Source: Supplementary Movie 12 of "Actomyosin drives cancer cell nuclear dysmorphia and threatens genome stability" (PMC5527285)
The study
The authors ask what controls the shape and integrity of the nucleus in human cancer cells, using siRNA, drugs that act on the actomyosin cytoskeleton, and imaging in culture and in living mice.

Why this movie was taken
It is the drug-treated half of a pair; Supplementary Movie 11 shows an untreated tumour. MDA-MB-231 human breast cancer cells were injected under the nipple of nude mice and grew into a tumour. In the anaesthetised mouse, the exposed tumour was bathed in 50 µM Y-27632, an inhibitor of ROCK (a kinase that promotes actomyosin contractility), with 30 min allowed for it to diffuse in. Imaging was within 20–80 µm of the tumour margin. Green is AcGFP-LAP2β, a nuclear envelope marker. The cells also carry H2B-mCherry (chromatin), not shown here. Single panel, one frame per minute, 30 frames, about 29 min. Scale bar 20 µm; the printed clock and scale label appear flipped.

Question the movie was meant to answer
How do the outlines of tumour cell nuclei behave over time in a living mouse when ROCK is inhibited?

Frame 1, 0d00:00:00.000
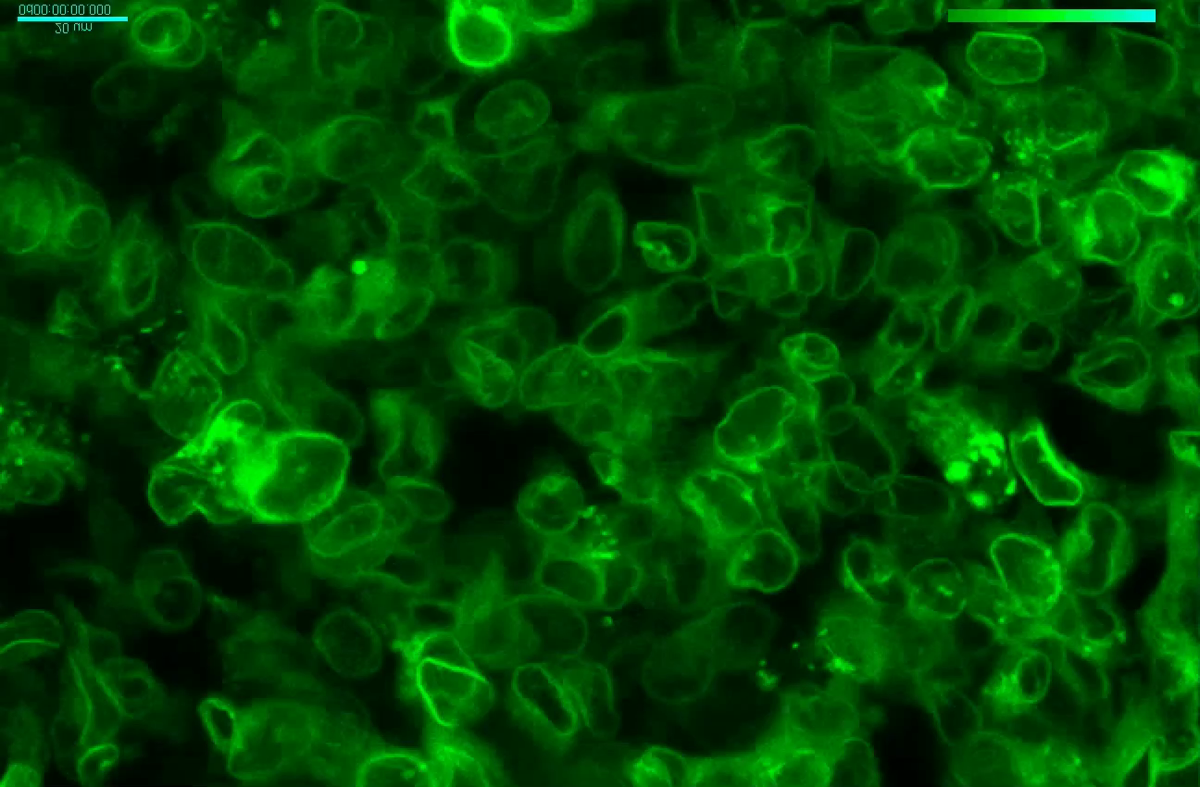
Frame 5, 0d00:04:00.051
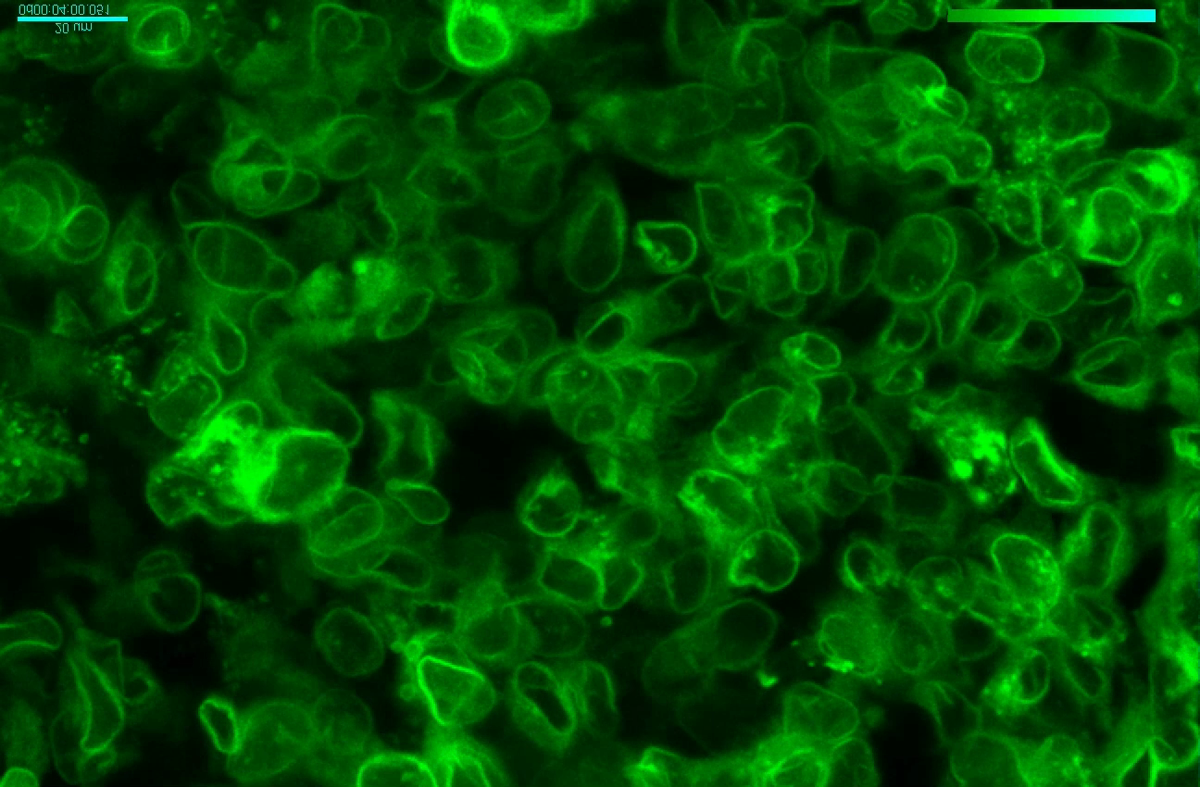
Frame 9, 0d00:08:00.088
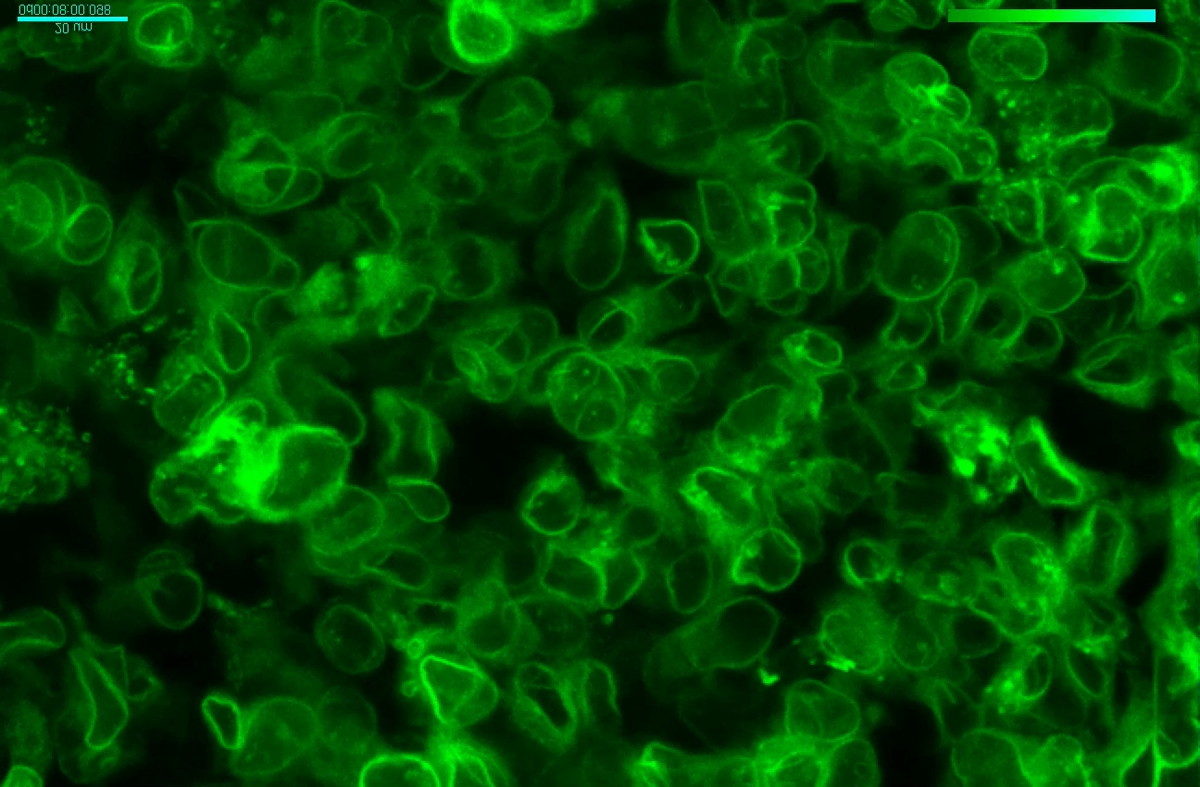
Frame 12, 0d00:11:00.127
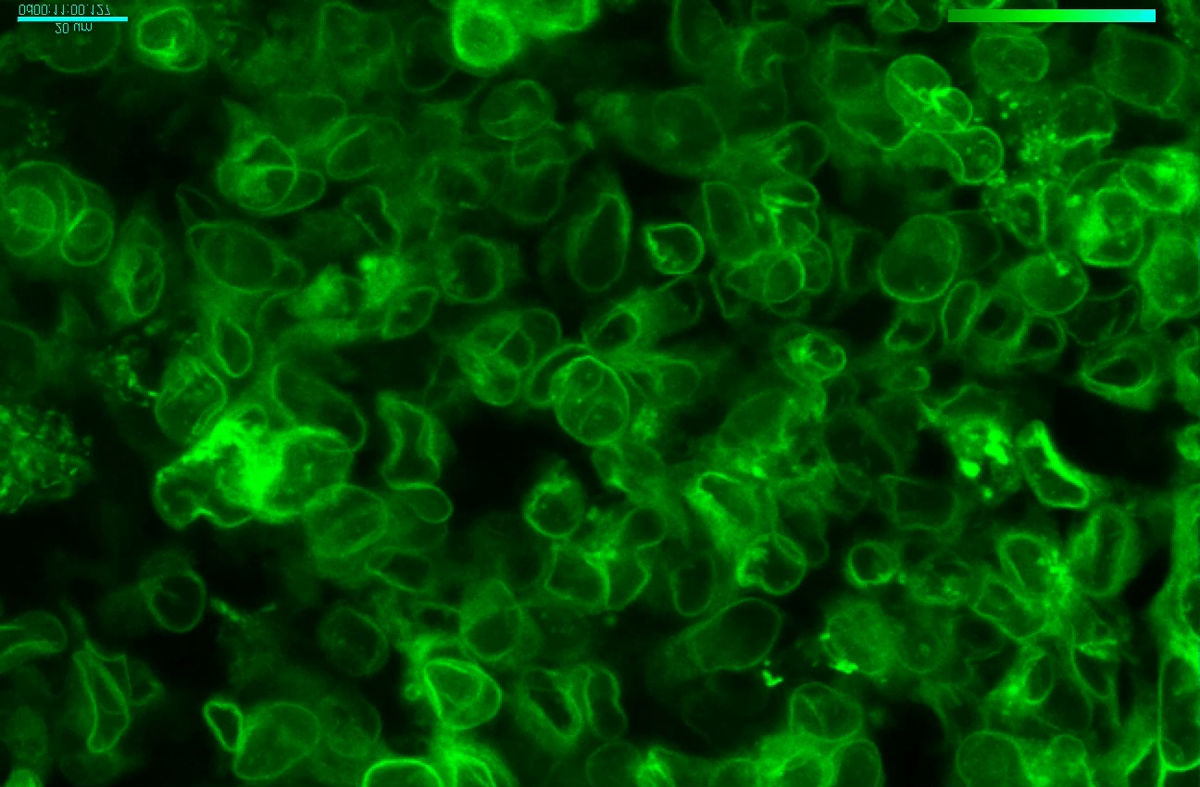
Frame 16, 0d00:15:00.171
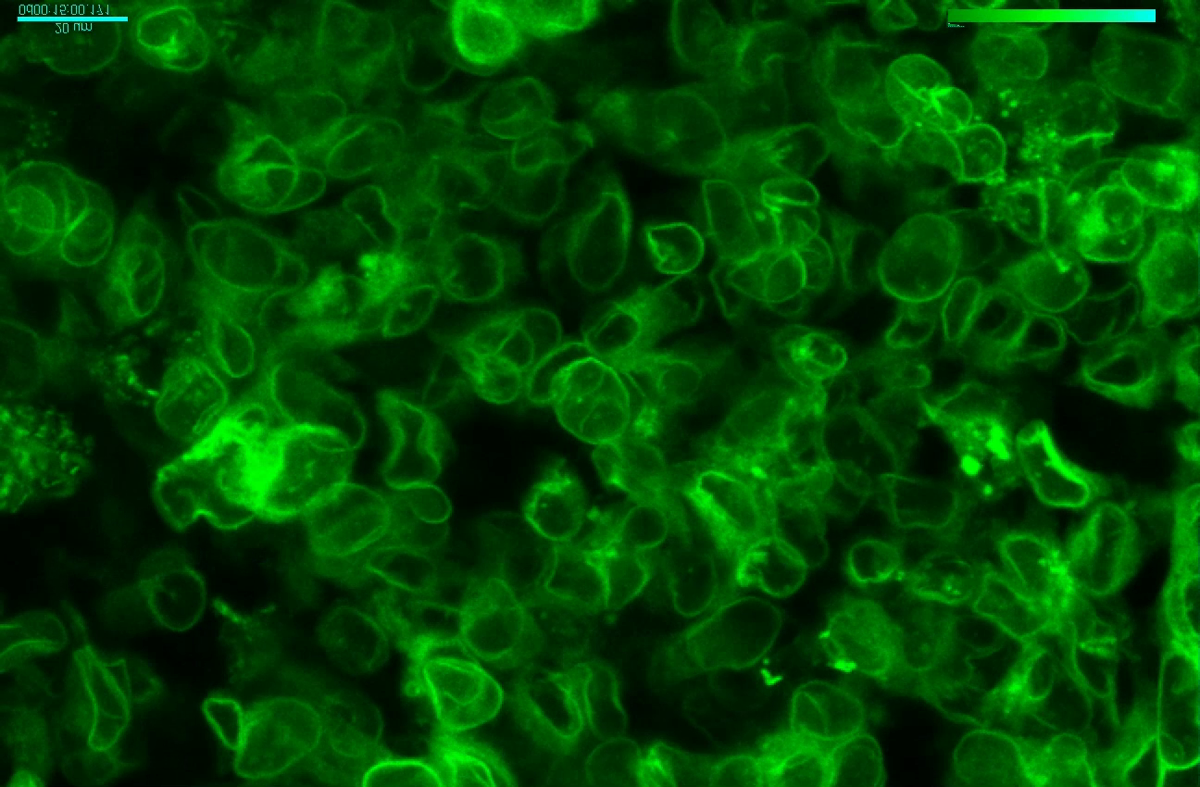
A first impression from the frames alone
The bean-shaped nucleus bends slowly in one direction and does not recover when nearby nuclei return to their opening views. Seen: at the start the gap-facing wall is gently curved. From about frame 11 it has a clear kink, and it still ends as an angular notch at frames 24-30. Meanwhile the faint oval beside the rectangular nucleus and the large oval just below the bean, both changed or lost mid-movie, regain profiles close to those at the start. Inference: if this region moved back toward its starting depth, a purely optical bend should have relaxed. The remaining kink may be real, slow creep of the envelope under a steady load, separate from ROCK-dependent fluctuation. Uneven tilt of the tissue is still possible.

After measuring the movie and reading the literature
Nucleus looks more bent, probably moving tissue
In a drug-treated mouse tumour, the wall of one bean-shaped cell nucleus (the only one measured there) looks about nine degrees more bent by the end of the half-hour movie, but its notch was already there at the start and no depth images exist, so a changing optical slice through moving tissue explains it at least as well as real, lasting bending.

The test that would decide this, a z-stack of the same nucleus over time, cannot be run: the movie is a single plane, and the claim rests on one nucleus in one movie. The question was whether that nucleus, at the edge of a dark gap in a ROCK-inhibited tumour, was slowly and permanently bent while its neighbours returned to their opening views.

Part of the observation holds. The gap-facing wall ends about 9 degrees more bent than it began, 22.9 degrees in frames 1-3 and 31.9 in frames 26-30, with similar results at three smoothings. Its described course does not hold. A notch is already visible in frames 1-2. The bend decreases to 16.8 degrees at frame 10, rises by about 8 degrees within two frames, stays nearly flat, climbs again around frames 20-26 and slips back slightly. The wall's outer edge has no clear trend until frame 26. That is not steady creep.

The onset falls at a disturbance of the whole field: step 10-11 is the worst match in 24 of 112 tiles, more than any other step. Both walls also change apparent thickness, as expected if the plane meets a slanted or folded envelope differently over time. The paper's z-sections of another nucleus show different outlines 3 um apart at one time.

Several results go against this optical reading. Wall thickness partly returns at the end but the bend does not. Two bend gains, at frames 11-12 and 20-21, fall on ordinary field steps, and the overall link is not significant (p 0.06). The untreated movie loses similarity to the same extent, but a bean-shaped nucleus there gained no bend; that is one rotating cell with a noisy trace, so it does not test the drug.

The neighbours' return is unsupported: 0 of 3 recover by image similarity, though by eye some opening features come back. The score also failed on a pair that visibly reappears, so it cannot disprove a return.

The paper reports only variances and averages of outlines. The nearest published work already describes irreversible nuclear shaping without myosin in culture, and indentation under Y-27632. Only the living setting would be new.

My conclusion: a measured change in a projected outline, most likely (about 60%) a changing optical section through moving tissue. Real bending remains possible; ROCK-independent creep is not shown.

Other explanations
1. Real bending from cell or tissue motion, about 20%. For: net +9 deg, late outer-edge rise to 32 deg, bend gains on ordinary field steps. Against: early notch, decrease before f10, outer edge flat until f26. Test needed: time-lapse z-stack, not available.
2. Real irreversible creep under a steady load, independent of ROCK, about 5%. For: compatible with irreversible shaping in culture. Against: falls then steps, so not creep-like. Tests needed and unavailable: seen load, unloading, drug washout, same nucleus before drug.
3. Measurement or display artefact (compression in f1-2, saturated wall at 252-255 grey levels in every frame; upper end wall entering the trace), about 10%. Against: the net change survives three smoothings and a shorter window.
4. Mixture of real bending and changing section that the data cannot divide, about 5%. Pure in-plane rotation does not change the angle (reasoning).

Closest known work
Nearest, opened by passages: PMC8730821, 'Viscous shaping of the compliant cell nucleus': nuclei, including abnormal breast cancer nuclei, are shaped irreversibly by cell-boundary motion, and flatten even with myosin inhibited. Same: lasting shape without contractility. Differs: culture, controlled removal of the cell. Left as new if the bend were real: only the in vivo setting, in one nucleus.
PMC9376816 (opened by passages): nuclei indent around posts equally with Y-27632 or blebbistatin; fibroblasts, known obstacle.
PMC7577492 (opened by passages): model and transwell work, plastic deformation with envelope kinks in confinement; no ROCK-inhibited tumour.
PMC5527285: source, opened.
PMC7175345: not opened, abstract only, viscoelastic model of the nucleus.

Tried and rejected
Left-gap nucleus as target: description does not match. Large-window kink trace: upper end captured the top wall late; there the ridge angle fell 34 to 27 deg at the end; replaced by a check. Automatic whole-nucleus contours: wrong outlines for most nuclei and a truncated bean, values not used. Similarity scores: no return seen, but the positive control failed too. Field decorrelation as evidence of drift: same in untreated Movie 11, so not used. First script gave no output. Search 34 irrelevant.

